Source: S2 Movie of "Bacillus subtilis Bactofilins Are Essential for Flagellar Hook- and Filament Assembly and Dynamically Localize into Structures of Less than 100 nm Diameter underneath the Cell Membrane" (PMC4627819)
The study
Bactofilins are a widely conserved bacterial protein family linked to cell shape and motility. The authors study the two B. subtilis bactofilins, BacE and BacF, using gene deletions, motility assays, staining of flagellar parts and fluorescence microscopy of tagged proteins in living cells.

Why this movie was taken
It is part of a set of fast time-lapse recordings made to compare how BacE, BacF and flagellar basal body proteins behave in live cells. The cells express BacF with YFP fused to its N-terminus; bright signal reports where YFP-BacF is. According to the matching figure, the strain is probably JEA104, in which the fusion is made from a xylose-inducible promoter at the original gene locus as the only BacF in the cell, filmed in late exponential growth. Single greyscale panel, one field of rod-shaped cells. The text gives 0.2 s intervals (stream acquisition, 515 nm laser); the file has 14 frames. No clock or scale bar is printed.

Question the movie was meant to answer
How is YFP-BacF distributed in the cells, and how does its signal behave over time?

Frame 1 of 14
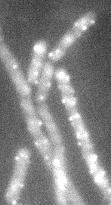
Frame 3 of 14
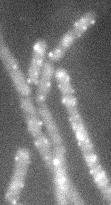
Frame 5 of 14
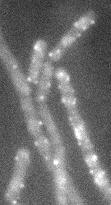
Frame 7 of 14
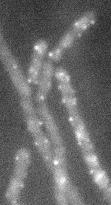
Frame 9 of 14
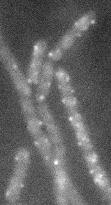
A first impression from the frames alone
Persistent BacF foci at cell tips, a place where flagellar basal bodies are usually scarce. Seen: the upper rod's outer-tip focus is in place throughout, and its inner tip carries a bright focus in frames 1-9. Established knowledge: in B. subtilis, basal bodies are distributed along the cylinder and disfavoured at the poles. Inference: some anchored BacF foci may therefore not be basal bodies, and static BacF could be two classes, flagellar and polar. Polar foci could also be misplaced or enriched because the fusion is made from an inducible promoter.

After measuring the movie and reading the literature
Still BacF spots sit near cell tips
In one short movie, still spots of the bacterial protein BacF sit near five of eight marked cell tips, but a flagellar motor protein also makes tip spots in the same study, so tip position alone does not show that these spots are a separate, non-flagellar kind.

The deciding test could not be run. S2 has no basal-body channel, and I found no printed count of BacF overlap with FliM at poles against flanks. What follows is what can be seen.

BacF does sit still near cell tips. Five of eight tips that I marked by hand carry a cap focus and three do not. On the upper rod, the outer-tip focus is the local maximum in 14 of 14 frames, with centroid scatter of 0.1 pixel or less. The inner-tip focus is also present in all 14; it dims after frame 9, the largest sustained fall among 14 foci measured, but does not leave. So the observation holds, with frames 1-9 marking brightness rather than presence. The cause of the dimming is untested.

Do tip foci stand apart? In persistence they do not. The measure separates static from mobile: 14 of the 20 brightest foci last the clip for BacF and 15 for FliG, against 0 and 1 in two BacE movies. Some results lean the other way. Caps hold more foci per length than flanks (6 in 48 pixels against 23 in 486, p=0.04), three of the five brightest foci are cap foci, and one cap focus jitters most. Tip placement was by hand, cap counts change with cap size, and overall brightness ranks are not clearly different. I claim only that these tips are not depleted.

The reader's argument needs tips to be poor in basal bodies. That is the general view, but it fails as a diagnostic here. The FliG movie has static foci at two of two free chain ends, and the one super-resolution FliG image has foci at both ends. The text places basal-body markers at poles, less often than on flanks. The FliG fusion is also xylose-driven, so a shared tag effect is not excluded.

The wider conclusion, that some anchored BacF is not on basal bodies, is already printed: 35% of BacF signals overlap FliM, and the interaction is called static but limited to a subset. By eye, one cell in Fig 4F has a BacF-only end and a mixed end. On the promoter worry, the text reports near-native expression, and low induction still shows foci near some ends.

The nearest paper is the source itself; only a rough position count is added. I put ordinary static BacF at about 68% and a distinct polar class at about 14%. Scoring the authors' existing BacF/FliM images by position would settle it.

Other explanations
1. A separate, non-flagellar polar BacF class: about 14%. For: 65% of BacF signals lack FliM; one Fig 4F end looks BacF-only; nominal cap excess and brightness bias in S2; bactofilins are subpolar in Myxococcus. Against: FliG makes tip foci too, in S3 and Fig 5E; the other Fig 4F end looks mixed; brightness ranks not clearly different overall (p about 0.2). Not tested: pole-specific colocalization.
2. Tip foci are mostly basal bodies: about 10%. For: S3 (2 of 2 ends), Fig 5E; a cap excess is also what S3 shows (2 foci in 12 px vs 19 in 434 px). Against: 35% overall overlap; a BacF-only end.
3. Expression or tag artefact concentrated at poles: about 7%. Against: text gives 102% of native-promoter level and functional motility; Fig 4E low induction still shows foci near some ends. For: S3 is also a xylose-driven YFP fusion, so a common tag effect is not excluded; the low-induction panel is a few dim cells.
4. Noise, drift or hot pixels: <1%.
Positive control for persistence: of the 20 brightest frame-1 foci, 14 (S2) and 15 (S3) last all 14 frames, against 0 (S4) and 1 (S1) in BacE.

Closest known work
Nearest: PMC4627819 (source, opened): static BacF, 35% FliM overlap, tip foci visible in its figures. What is left as new is only a rough position count in one movie (5 of 8 tips), with no colocalization.
PMC12153297 (opened, passages): FliM basal bodies largely stationary; polar accumulation seen in flhF and rod mutants, notably at old poles at chain ends. No BacF.
PMC12327844 (opened, passages): about 26 basal bodies in a grid, characteristic absence of flagella at the pole. Supports the first reader's premise; no BacF.
PMC12826062 (opened, passages): review; peritrichous flagella typically exclude poles.
PMC9103452 (opened, passages): bacEF motility defect depends on strain, none in 168.
PMC13649987 (opened, passages): bactofilins recruit BacR to membrane foci; no BacF pole data in passages read.
PMC3538361 (Guttenplan 2013): tried, not in the open collection, not read.
PMC5703909 (abstract only): Myxococcus BacNOP at subpolar regions.

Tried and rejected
Claiming polar enrichment: not made. The excess is nominal (p=0.04), holds at stricter detection thresholds, but depends on hand-placed tips and cap size. Inner-tip focus vanishing after frame 9: rejected; it dims but stays the local maximum. Calling that dimming ordinary: only partly; it is the largest sustained fall of 14 foci. Claiming identical jitter at tips and flanks: withdrawn; 3 of 4 cap foci measured match the flanks, one has the largest jitter. Hot pixels or noise: rejected. S6 as a BacF colocalization test: it carries BacE.

